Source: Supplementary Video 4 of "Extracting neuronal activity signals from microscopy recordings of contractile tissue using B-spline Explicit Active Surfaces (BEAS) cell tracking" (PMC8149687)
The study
The authors develop software that outlines and follows nerve cell bodies in calcium imaging recordings of the enteric nervous system, the nerve network within the gut wall, where the tissue can contract and the cells can change brightness.

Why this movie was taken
It is an example of one-layer contour tracking combined with ROI tracking on a real tissue recording. Single panel, greyscale fluorescence of a calcium indicator (GCaMP, brighter when calcium rises; largely excluded from the nucleus; the exact version used here is not stated). Coloured dotted closed outlines are software contours of tracked neurons; coloured rectangles are manually added regions whose positions are calculated from the tracked contours. Colours only tell items apart. A small x in one green outline is not explained. Printed labels give time (1 sec at frame 1, 10 sec at frame 100); the file has more frames than this count. Species, gut region, any stimulus and scale are not stated for this movie.

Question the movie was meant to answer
How do the tissue, the outlines and the rectangles behave over the recording, and how do the overlays relate to the structures beneath them?

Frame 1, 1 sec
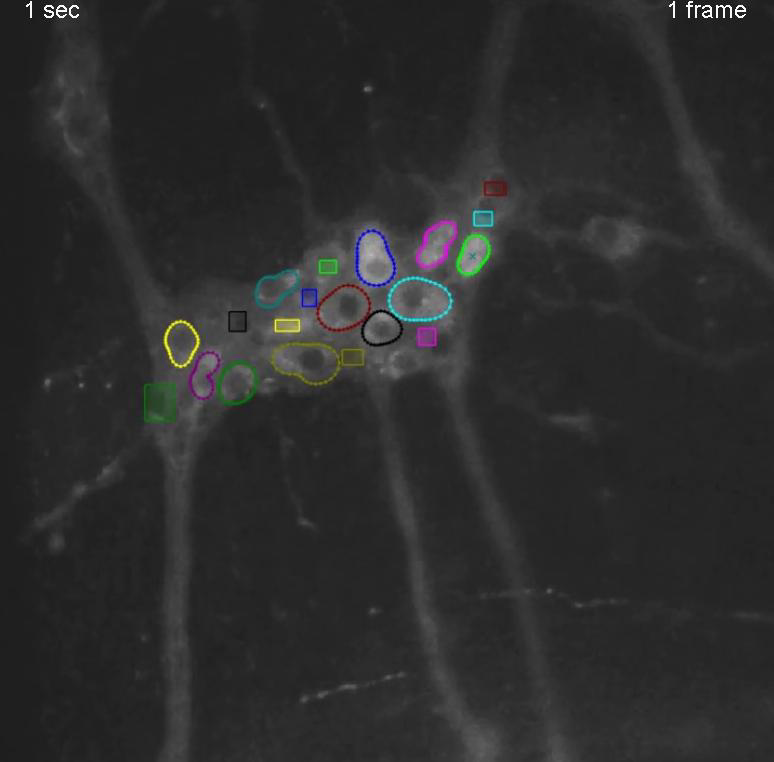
An enteric ganglion lies in the gut wall as a cluster of packed nerve cell bodies, joined to the rest of the network by thick bundles of nerve fibres that leave it on both sides. Thin beaded processes outside the ganglion are probably varicose axons, and a few cell bodies sit apart from it. In the gut generally, such neurons sense stretch and chemistry, signal to one another through synapses, and drive the smooth muscle. When a neuron fires, calcium enters through voltage-gated channels and GCaMP brightens. Muscle contraction can also drag the ganglion, so a fixed measuring region could mistake movement for activity. The recording tests whether measurements can stay with the same cells.

At this first moment, several neurons show GCaMP in the cytoplasm around a darker nucleus, the expected resting distribution. Some somata are brighter than their neighbours, but one frame cannot separate higher calcium from more indicator or better focus. Eleven contours mostly follow soma edges; the lobed ones could be irregular cells or two overlapping ones. Nine rectangles cover mainly the dimmer, less defined tissue between somata and near the fibre tracts, while at least one visible cell at the ganglion's edge is left untracked. Whether the muscle is contracting cannot yet be judged.

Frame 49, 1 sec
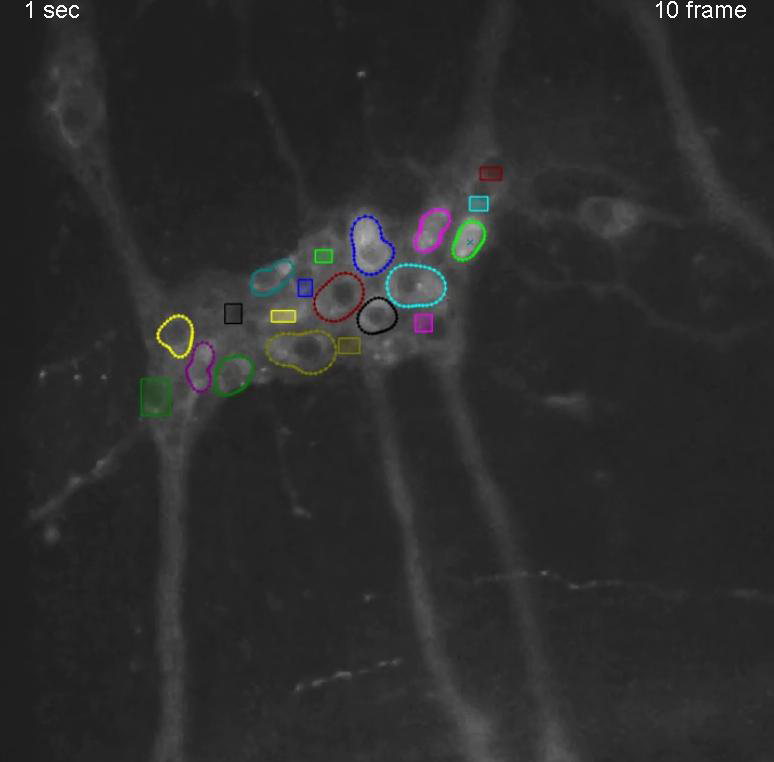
The gut wall is moving and carries the ganglion with it. Over about a second, the cell bodies, fibre bundles and beaded axons all shift together, mostly along the length of the thick bundles, and they speed up over the interval. The displacement is uneven: the ganglion end nearest the isolated soma travels about twice as far along the bundles as the opposite end, and the isolated soma further still, so the tissue is deforming or turning, which stage drift alone would not explain. Smooth muscle contracting or relaxing is the likely cause, though no muscle is visible.

No neuron shows a clear, lasting GCaMP rise, so this movement comes without obvious firing in these somata. The isolated somata keep their dark nuclei, and small flickers in that contrast are no larger than video compression produces. The contours stay with their cells and the rectangles keep their places among them. Some lobed contours change shape briefly while the neurons beneath do not, so that is fitting noise.

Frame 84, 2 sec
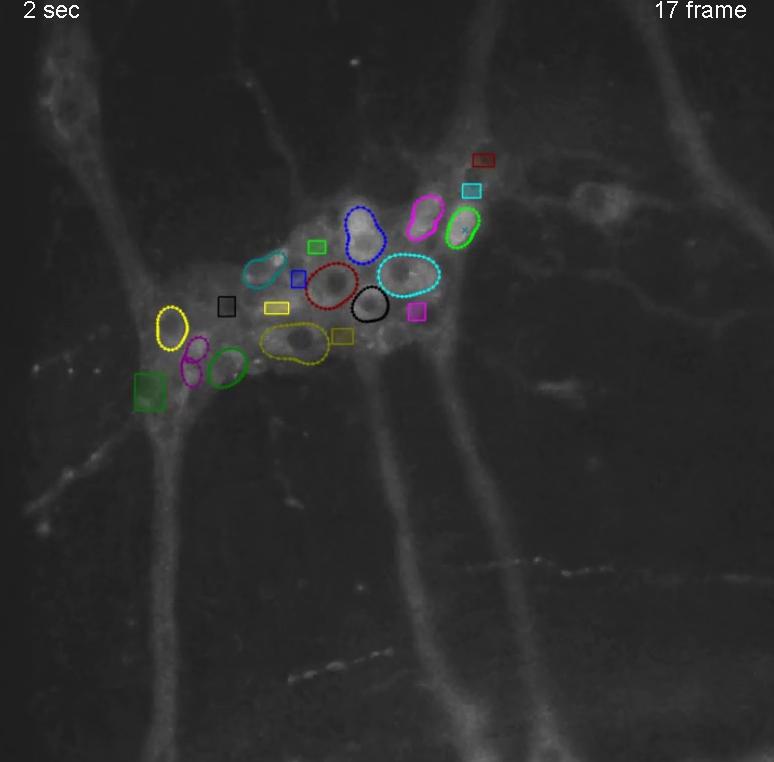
The gut wall keeps pulling the ganglion in the same direction, now with a larger sideways component and with a brief slackening near the end. The end nearest the isolated soma moves nearly twice as far along the bundles as the opposite end, while the sideways shift is similar throughout. This continued shear or rotation fits sustained smooth-muscle shortening or relaxation better than a brief twitch, but cannot tell which.

GCaMP shows no convincing rise in any soma, so the neurons seen here give no sign of driving the movement; it could be muscle-generated or driven by neurons elsewhere. The isolated somata keep bright cytoplasm around dark nuclei, without a lasting change. The rectangles follow the local shift, moving less at the slow end than at the fast end. One narrow contour near that slow end pinches into a figure of eight without a matching division of the tissue, so its shape is unreliable, perhaps because it spans two adjoining dim cells.

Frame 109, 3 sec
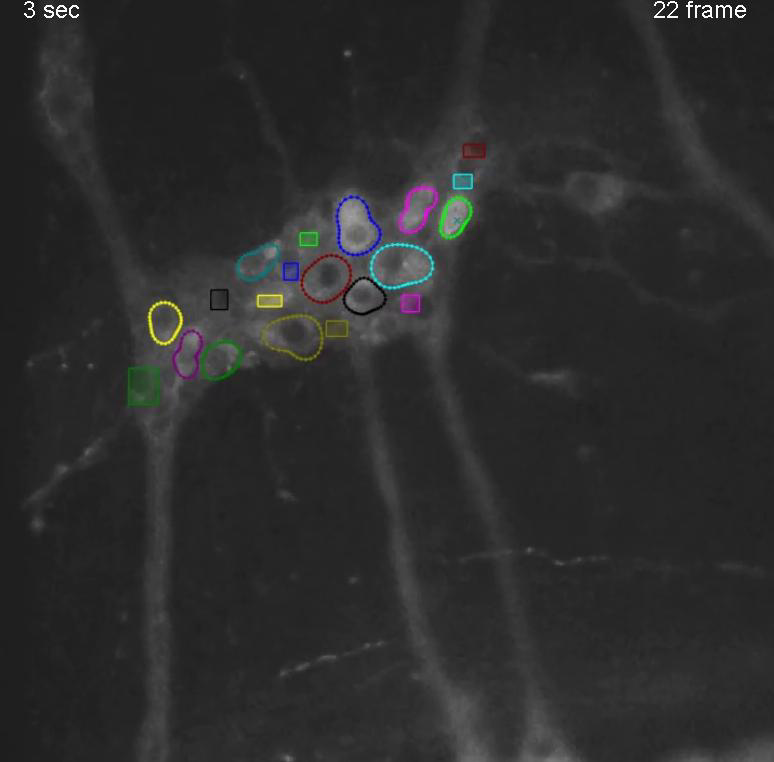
The gut wall goes on carrying the ganglion the same way and faster again, with no rebound, so whatever drives the movement has now acted for about two seconds. Along the fibre bundles, the end nearest the isolated soma still moves about one and a half times as far as the opposite end, while the sideways shift is nearly uniform. Beaded axons beyond the ganglion move too, so the surrounding tissue layer is deforming. Slow smooth-muscle shortening or relaxation remains the likely source. The shift also brings a brighter structure to the edge of the field, perhaps another bundle or ganglion.

No soma shows a convincing GCaMP rise; the small changes in nuclear contrast and bright spots are no larger than compression noise.

The rectangles keep their places in the moving tissue. The pinched contour reopens to a peanut shape over unchanged cells, supporting a fitting error, while a lobed contour nearby retracts from one end without matching cell shrinkage.

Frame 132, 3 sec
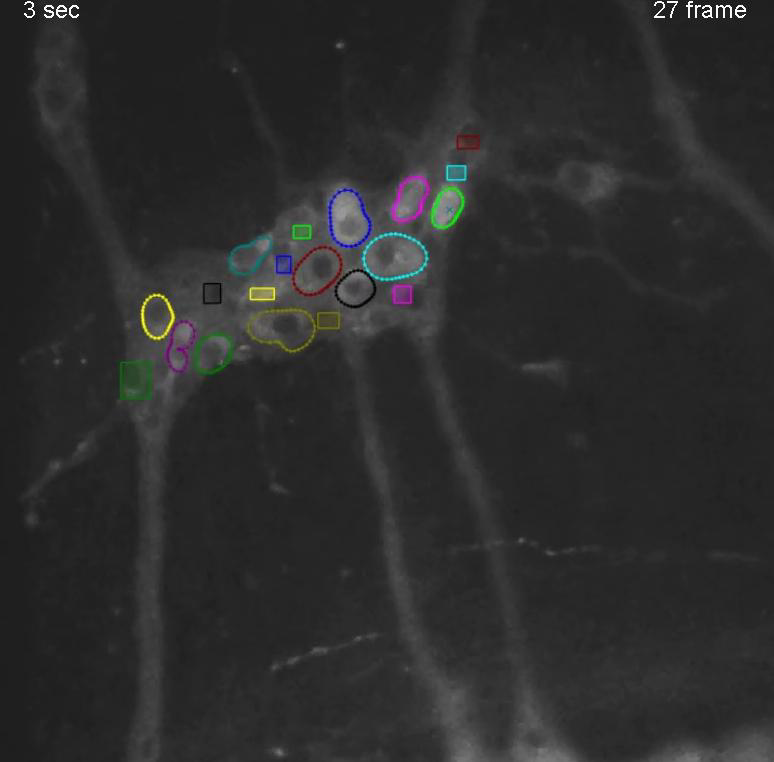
The gut wall is still carrying the ganglion the same way, at close to its fastest pace so far. Along the fibre bundles, the lagging end moves about two-thirds as far as the end nearest the isolated soma, much as before, and the sideways shift remains similar throughout. The ganglion therefore goes on tilting and shearing at a steady rate, which fits a sustained, uneven muscle pull, though some bulk drift cannot be excluded. More of the bright structure enters at the field edge.

The isolated soma and the one within a distant bundle show no lasting GCaMP rise.

The rectangles keep their places among the cells. The narrow contour pinches into crossed lobes again at the same waist; this modestly favours two adjoining dim cells, but a self-crossing outline cannot be a membrane. The lobed contour re-extends beyond its nucleus-bearing soma, which does not grow.

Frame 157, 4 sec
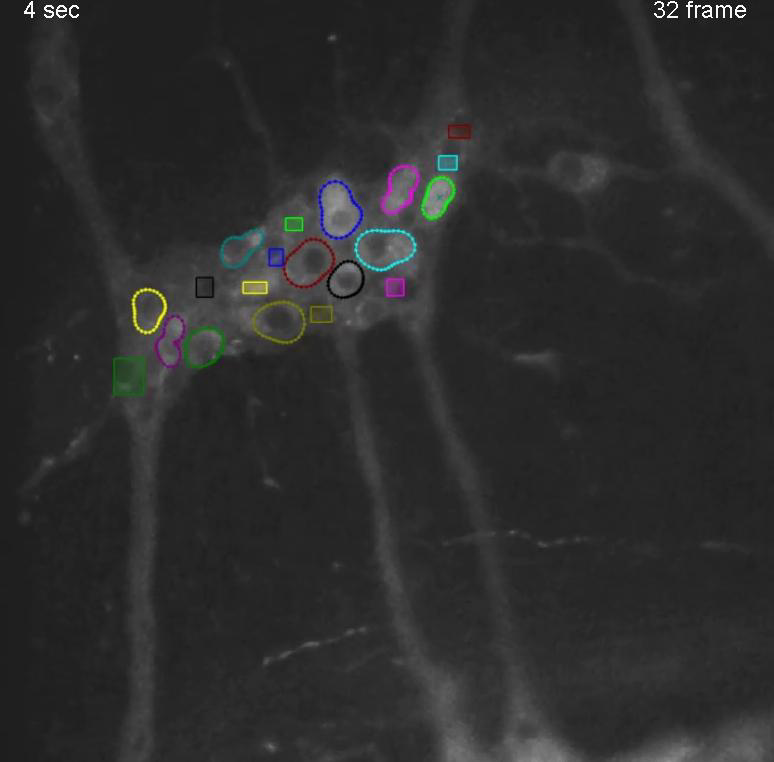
The gut wall is still drawing the ganglion the same way without reversing. Along the fibre bundles, the lagging end moves roughly 0.6 times as far as the end nearest the isolated soma, while the sideways shift stays similar throughout, so the ganglion keeps tilting. A sustained, uneven pull, probably from smooth muscle, still fits best. The soma in the distant bundle fades because this movement is carrying it to the edge of the imaged field; the isolated soma keeps its dark nucleus.

No soma shows a convincing GCaMP rise, so the movement continues without visible firing here.

The rectangles follow the local motion. The narrow contour reopens and stays peanut-shaped, and the elongated one withdraws onto its nucleus-bearing soma, a better fit. A large contour in the middle of the ganglion shortens and indents suddenly at the end, with no matching change in its cell, so a signal averaged inside it could shift without any calcium change.

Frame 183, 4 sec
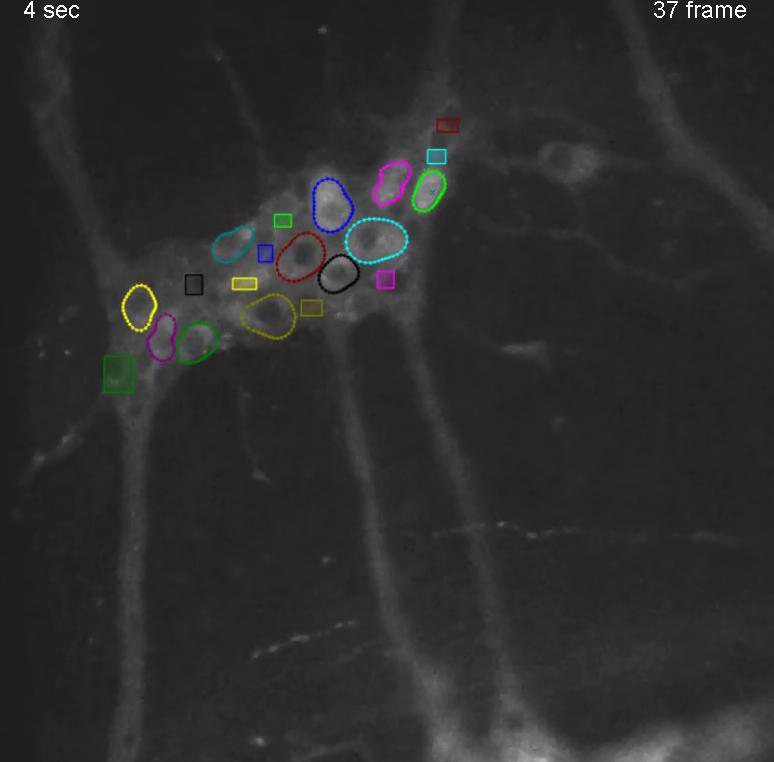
The ganglion is still being carried the same way, with no pause or reversal. The sideways shift is nearly uniform and now exceeds the shift along the fibre bundles throughout the ganglion, because movement along the bundles is slowing while the sideways pull is not. Along the bundles, the lagging end moves a little over half as far as the end nearest the isolated soma, and that soma moves furthest of all. The tissue therefore continues to shear or rotate, most likely through slow smooth-muscle shortening or relaxation, possibly with some bulk drift.

No soma shows a convincing GCaMP rise. The isolated soma keeps a ring of GCaMP around its nucleus, while the soma in the distant bundle is being carried out of the imaged field.

The rectangles keep their places among the cells. The large central contour rounds out again within a few frames and holds that oval without its cell swelling, so its earlier indentation was a fitting error. The narrow contour pinches again, then reopens over unchanged tissue.

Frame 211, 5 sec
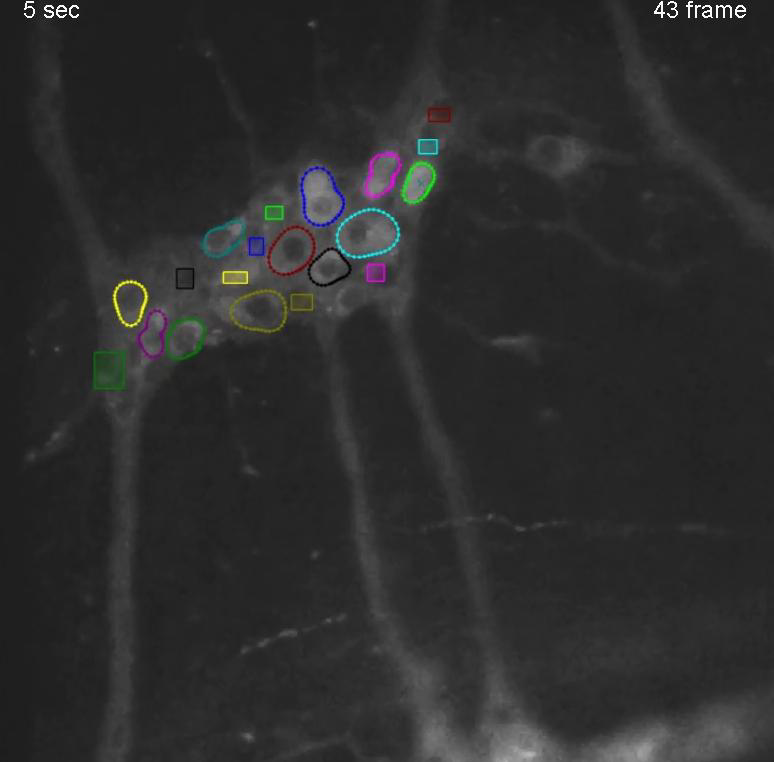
The gut wall keeps drawing the ganglion the same way with no rebound, but its two components are separating: the sideways shift is now about one and a half times the shift along the fibre bundles, which is slowing. The sideways shift remains nearly uniform, while along the bundles the lagging end moves a little over half as far as the opposite end. Sustained smooth-muscle shortening or relaxation still fits, with some bulk drift possible.

At the ganglion's edge, near where a bundle leaves, an untracked cell body appears as a GCaMP ring around a dark centre. It becomes slightly easier to see without becoming brighter, so this is not a calcium rise. No tracked soma shows a convincing rise either.

The rectangles follow the local motion. The elongated contour stretches beyond its nucleus-bearing soma for several frames, then withdraws onto it without the cell changing, so this fitting error recurs.

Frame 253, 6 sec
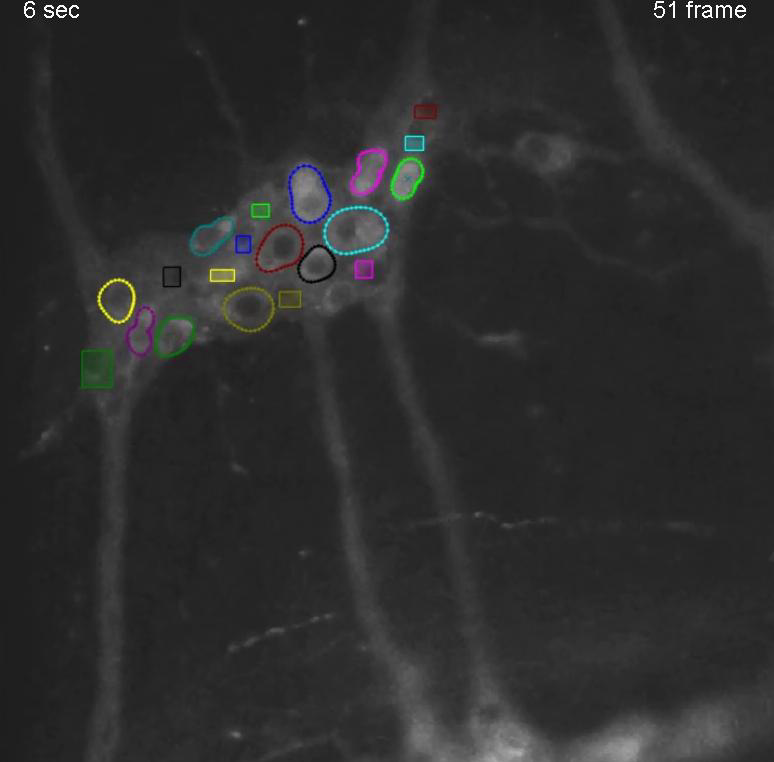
The gut wall's pull along the fibre bundles is coming to a stop while its sideways pull continues. Most of the ganglion now shifts across the bundles at least four times as far as along them, and by the end of the interval movement along the bundles has ceased, five seconds into the recording. The sideways movement also slows. The isolated soma and the beaded axons travel almost as far as the ganglion, so the layer moves more nearly as a sheet, still tilted by about five degrees from its starting angle. One muscle pull probably reached its limit before another, though bulk drift is harder to exclude for the sideways part.

The untracked soma at the ganglion's edge keeps its GCaMP ring without brightening. No tracked soma shows a convincing rise.

The rectangles follow the local motion. The elongated contour twice stretches past its nucleus-bearing soma, then closes to a rounder outline around it while the cell itself stays unchanged.

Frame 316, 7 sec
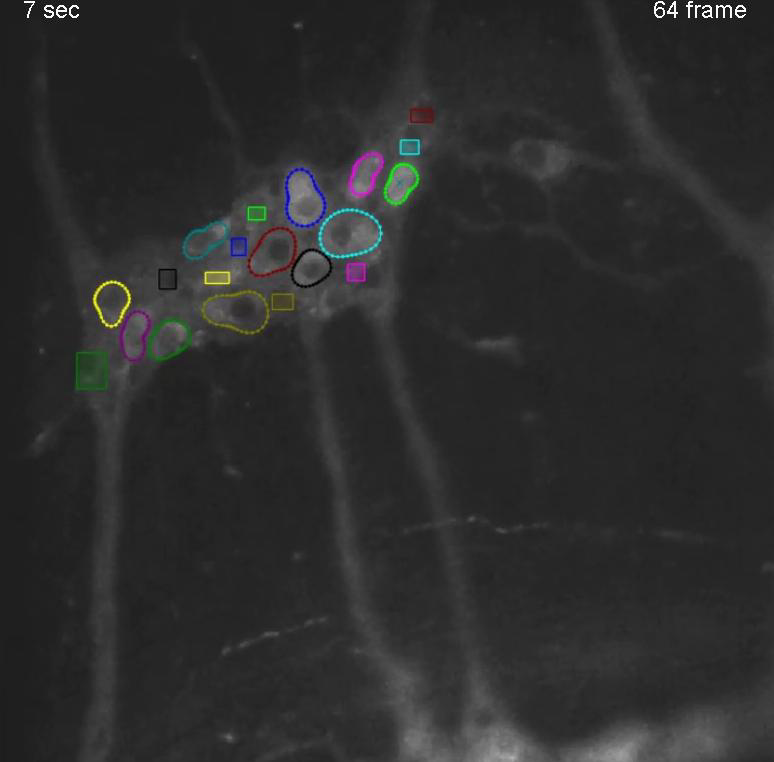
The gut wall reverses. Movement along the fibre bundles has turned back toward its starting position, while the sideways pull slows, stops about six seconds into the recording and begins to return by the end of the interval. The two directions therefore turn about a second apart, so the ganglion rounds a curve and does not simply retrace its path. Relaxation of one muscle layer slightly before another could produce this, as could one pull whose direction rotates; no muscle is visible to decide. The isolated soma and the nearby ganglion end return further along the bundles than the opposite end, so the tilt starts to undo itself.

No tracked soma shows a convincing GCaMP rise at the turn, and the untracked soma at the ganglion's edge stays dim and steady.

The rectangles keep their places among the cells through the reversal. The elongated contour spreads early over tissue beside its nucleus-bearing soma and stays stretched, though the soma does not grow; its averaged signal would now include neighbouring cytoplasm or fibres.

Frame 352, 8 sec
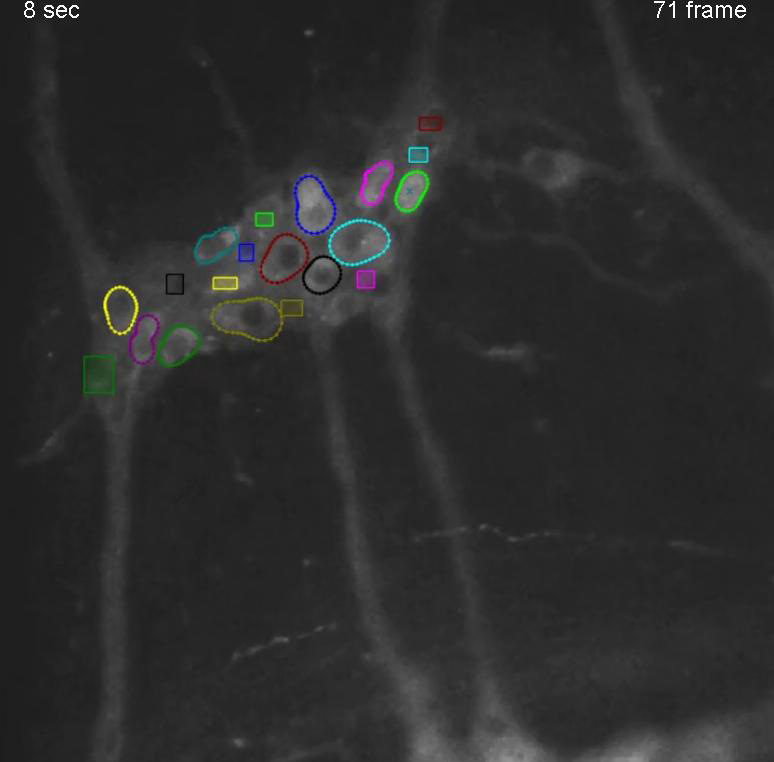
The gut wall is now returning. The ganglion moves back both across and along the fibre bundles, steadily and at close to the speed of the outward movement, so the earlier pull is being released or opposed. The return is uneven like the outward trip: along the bundles, the lagging end recovers about two-thirds as far as the end nearest the isolated soma, so the ganglion's tilt is being undone. Relaxation of smooth muscle, with elastic recoil of the wall, would probably do this; contraction elsewhere could too.

No soma shows a convincing GCaMP rise. The apparent fading of dark nuclei in the isolated soma and the large central neuron is no larger than compression noise, and neither cell brightens overall.

The rectangles keep their approximate places. The contour at the lagging end narrows briefly, then rounds out over an unchanged cell, while the elongated contour still extends beyond its nucleus-bearing soma.

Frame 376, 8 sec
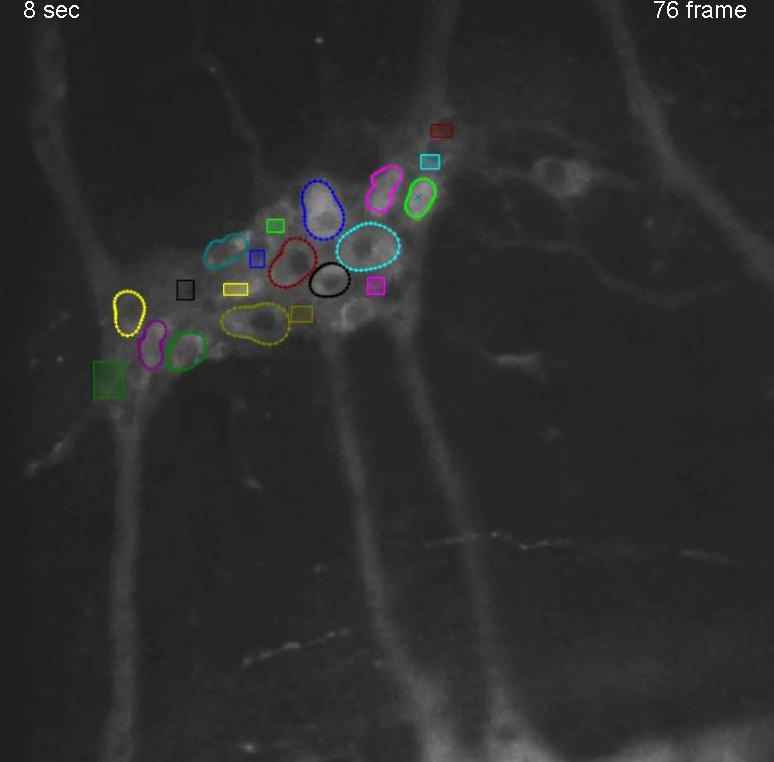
The untracked soma at the ganglion's edge fires a GCaMP transient while the gut wall carries the ganglion back toward its start. Within about half a second, beginning about seven seconds into the recording, its whole body brightens by about a fifth, with both the ring and the darker centre rising. Most neighbouring somata, and the bundles and isolated soma, change by only a few percent. A change this fast and confined to one cell fits calcium entry better than focus or movement. The cell is small and could be a neuron or, less likely, glia. Because it starts about a second after the movement turned, release of strain or synaptic input could have triggered it, but a single event cannot link them. No tracked soma shows a matching rise.

The return continues in both directions, with the lagging end recovering about three-quarters as far along the bundles as the opposite end.

The rectangles keep their approximate places, but none covers the active cell. The contour below the large central neuron flattens and one beside it becomes pear-shaped, without matching cell changes.

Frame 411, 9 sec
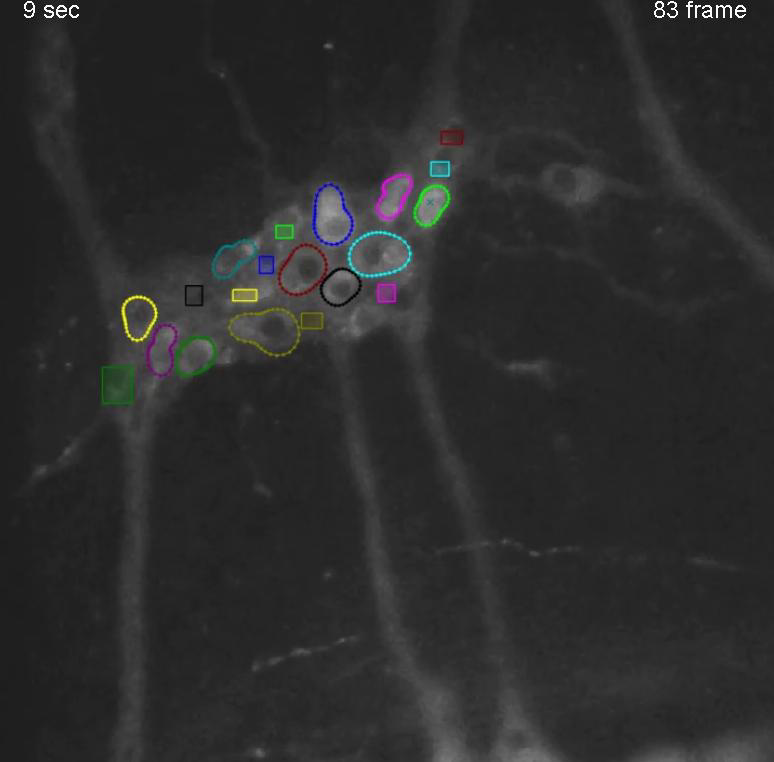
The gut wall continues to return the ganglion across the fibre bundles, with a smaller return along them, and slows toward the end. Along the bundles, the lagging end recovers about two-thirds to three-quarters as far as the end nearest the isolated soma, so the tilt goes on easing. The bright structure that had entered at the field edge retreats as the tissue moves back. Relaxing muscle or an opposing pull could both produce this.

The untracked soma stays well above its earlier GCaMP level and dims only slightly. This slow decay after a fast rise is what calcium clearance and a slow indicator would give. No tracked soma shows a similar rise: the bright patch beside the large central neuron's nucleus varies in sharpness but not in brightness.

The rectangles keep their places. The contour below that neuron rounds out and a neighbouring lobed one becomes oval, while another grows pear-shaped, without matching cell changes.

